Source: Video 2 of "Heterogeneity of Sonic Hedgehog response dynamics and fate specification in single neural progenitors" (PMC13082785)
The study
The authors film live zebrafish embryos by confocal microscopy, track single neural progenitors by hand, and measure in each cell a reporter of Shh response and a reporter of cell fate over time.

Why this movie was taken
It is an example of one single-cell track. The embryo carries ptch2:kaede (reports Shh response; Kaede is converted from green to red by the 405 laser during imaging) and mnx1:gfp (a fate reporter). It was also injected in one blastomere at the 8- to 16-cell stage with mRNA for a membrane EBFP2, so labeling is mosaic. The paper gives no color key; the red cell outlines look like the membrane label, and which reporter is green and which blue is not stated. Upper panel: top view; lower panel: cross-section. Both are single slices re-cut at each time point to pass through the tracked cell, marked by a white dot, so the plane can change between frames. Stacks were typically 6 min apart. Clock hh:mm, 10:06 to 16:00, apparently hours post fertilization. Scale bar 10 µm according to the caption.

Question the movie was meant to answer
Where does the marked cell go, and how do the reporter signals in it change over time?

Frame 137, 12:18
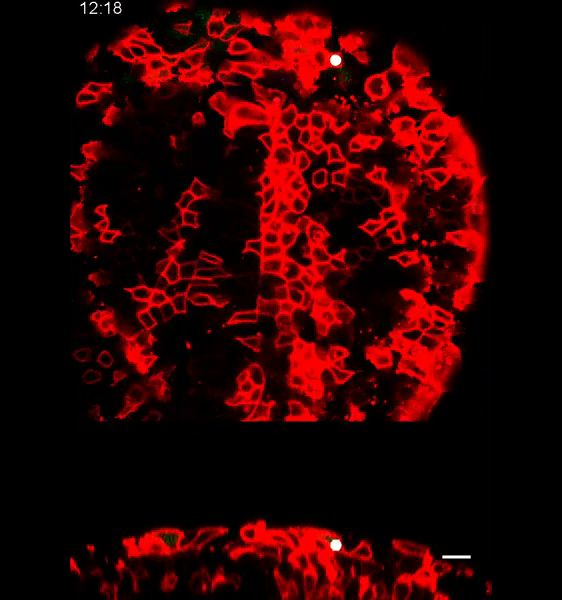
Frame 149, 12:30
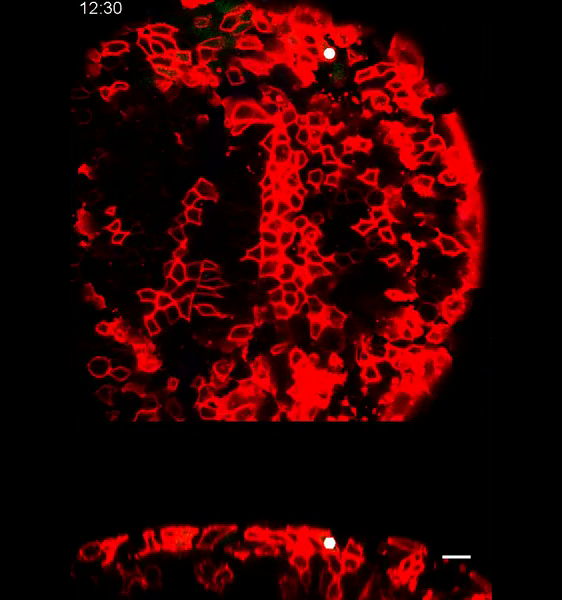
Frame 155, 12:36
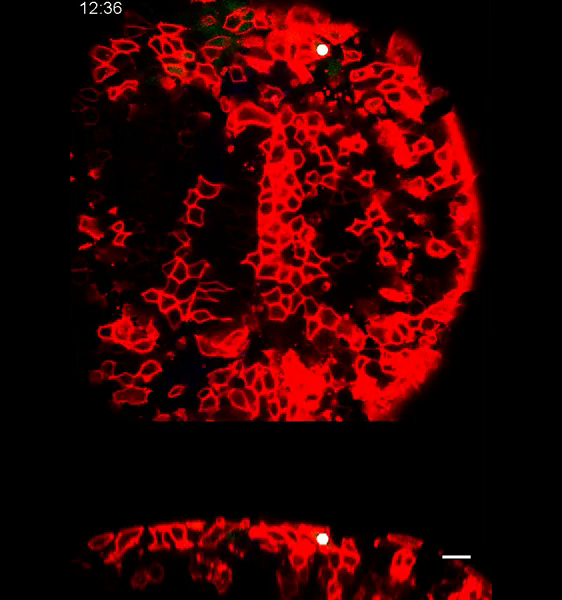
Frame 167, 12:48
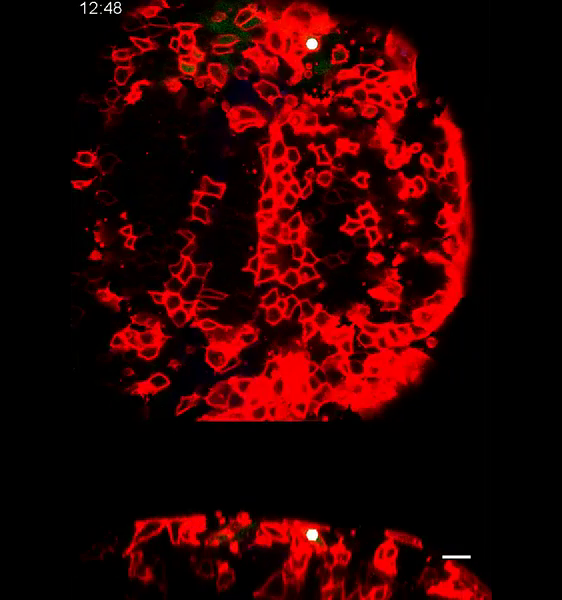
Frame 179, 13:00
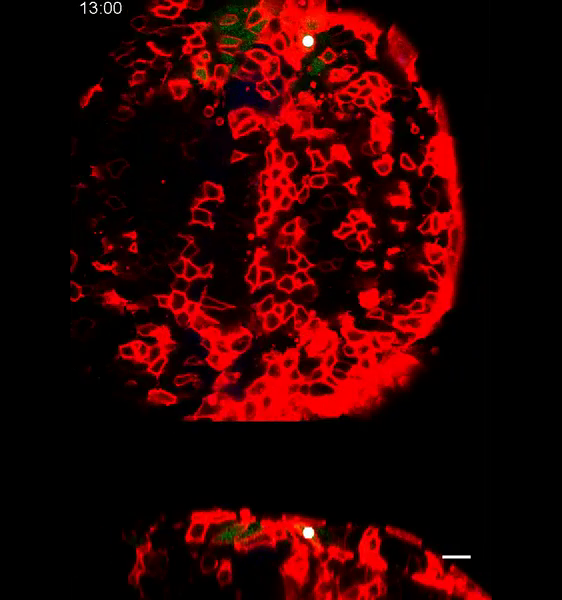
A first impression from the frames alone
The probable fate reporter starts as two separate lateral patches before Kaede is visible, then the patches join over the midline. Seen: the second signal is first weak beside the tracked cell and on the opposite flank by about 12:18. It stays as two areas with a gap between them to about 13:12 and forms an arch by 13:24. The third signal first becomes visible at 12:36 and grows in the gap. Inference: if the second signal is mnx1:gfp, it begins away from the medial domain of strong Shh response, and the arch forms at least partly because expressing cells converge. Early expression may depend on another cue, a low Shh dose or a permissive transgene. Detection sensitivity differs between reporters, so the order of appearance does not prove the order of transcription.

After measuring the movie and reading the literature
Motor-neuron reporter appears both sides of midline
In one zebrafish embryo the motor-neuron reporter appears on both sides of the midline of the flat neural plate and the lit areas then close over the strongly Shh-responding middle, but one lit area was near the midline from the start and the reporter's apparent lead over the Shh reporter reverses in another movie.

What could not be tested comes first. There is one mnx1:gfp movie of one embryo, no Shh inhibition, no transcript staining and no raw stacks, so cause and transcription order are untested. One measurement also goes against a lateral-first start: a region just left of the midline brightens as early as the flanks.

What remains is a real bilateral signal. With green amplified, it emerges on the far left at about 12:00 and on the right by about 12:06, above a control background. At 12:18 the cross-section has two separated patches. In the top view the bands drift inward, and by 13:24 green arches over a medial, ventral blue domain. Fig. 1C's color key and the caption make green GFP and blue Kaede.

Several details of the first reading fail. There are three green groups, not two, and the near-medial left one approaches the midline by 12:24-12:48. The cross-section is re-cut through the tracked cell, and at 12:36 one left patch gives way to another. The arch therefore mixes convergence, new signal and changed sampling, in shares I could not measure. Kaede is detectable at about 12:06, not 12:36. The tracked cell brightens only from about 12:40, later than its neighbours.

With olig2:gfp, a different pMN reporter, a bilateral start appears in 2 of 2 movies: clear in Video 3, brief in Video 4. Video 3 also has an arc at the top edge, so its flanks are not clean stripes. Nkx2.2 in Video 1, checked only by eye, lacks clear flanks. Timing does not hold: GFP leads Kaede in 1 of 2 olig2 movies and follows it by about 2 h in the other. The authors also say the two channels cannot be compared on one time axis.

The likely explanation is ordinary: pMN cells become visible off the midline and tissue convergence helps unite them. The paper draws flanking GFP cells in Fig. 1B and plots pMN convergence in Fig. 6B, but I found no plot or statement of bilateral mnx1:gfp onset. Figs 3 and 4 were not viewed. Huang et al. report convergence of floor-plate progenitors; Xiong 2013 could not be opened.

One loose end: the tracked cell shows almost no blue for about two hours after green appears, and late dorsal tissue is green but blue-poor. A permissive or low-dose transgene or a dim Kaede display would both do this.

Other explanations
Not mutually exclusive.
1. Sensitivity, maturation or display scaling sets the order of appearance: about 80%. For: green leads Kaede by roughly 0.5-0.7 h in Video 3 (about 10.5 vs 11.2 h) but lags by about 2 h in Video 4 (about 12.5 vs 10.4 h), same reporter pair; the authors say the channels cannot be put on one time axis. Against: the two movies also differ in axial level, and my onsets are whole-field, not per cell.
2. Section-plane change: certain as a contributor, about 10% as the whole cause. For: left cross-section patch replaced at 12:36. Against: smooth drift in the top view; Video 3 shows it and is not described as re-cut round a cell.
3. Onset of new GFP near the midline, rather than cell convergence, closes the gap: about 35% as the larger cause. For: near-medial group rises early and brightens in place. Against: inward drift of both flanks and of the tracked cell.
4. Shh-independent or permissive mnx1:gfp in some cells: about 20%. For: at 16:00 dorsal rows have mean green 98-158 with blue 5-11; tracked cell has blue 0-2 until about 14:45. Against: Kaede is displayed dimly, and an olig2 reporter also starts bilaterally. Untested.
5. Channels reversed: about 3%. Against: Fig. 1C and the midline position of blue.
6. Red crosstalk or compression: under 5% for the lateral patches. Against: red-rich control stays at 4.4-6.2. It may affect the weakest early values.

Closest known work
PMC13082785 (source, opened) is nearest: convergence of lateral pMN cells (Fig. 6B), flanking GFP cells drawn (Fig. 1B), bilateral olig2:gfp (Video 3). Left as new: only that the mnx1:gfp signal itself is seen bilaterally early, in one embryo.
PMC3369957 (Huang 2012, opened by keyword passages): LFP progenitors spread mediolaterally at 11 hpf and converge into two rows; different fate, no mnx1 onset.
PMC9530849 (opened by keyword passages): mnx1 as a motor-neuron marker in trunks from 28 hpf; no neural-plate onset.
PMC4022452, PMC12509490 (search abstracts only, not opened): neural-plate convergence.
Xiong 2013, likeliest earlier report, could not be opened.

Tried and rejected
Rejected: channel reversal; red crosstalk as the source of the lateral patches; duplicated or spliced frames; GFP-before-Kaede as a general rule (Video 4 reverses it); Kaede first visible at 12:36; a gap empty to 13:12; a strictly lateral-first start. Four searches for early bilateral mnx1/hb9 or olig2 reporter onset gave no direct report. Could not be run: per-cell onset of both reporters (no raw stacks or tracks), Shh inhibition, transcript staining, a second mnx1:gfp movie.

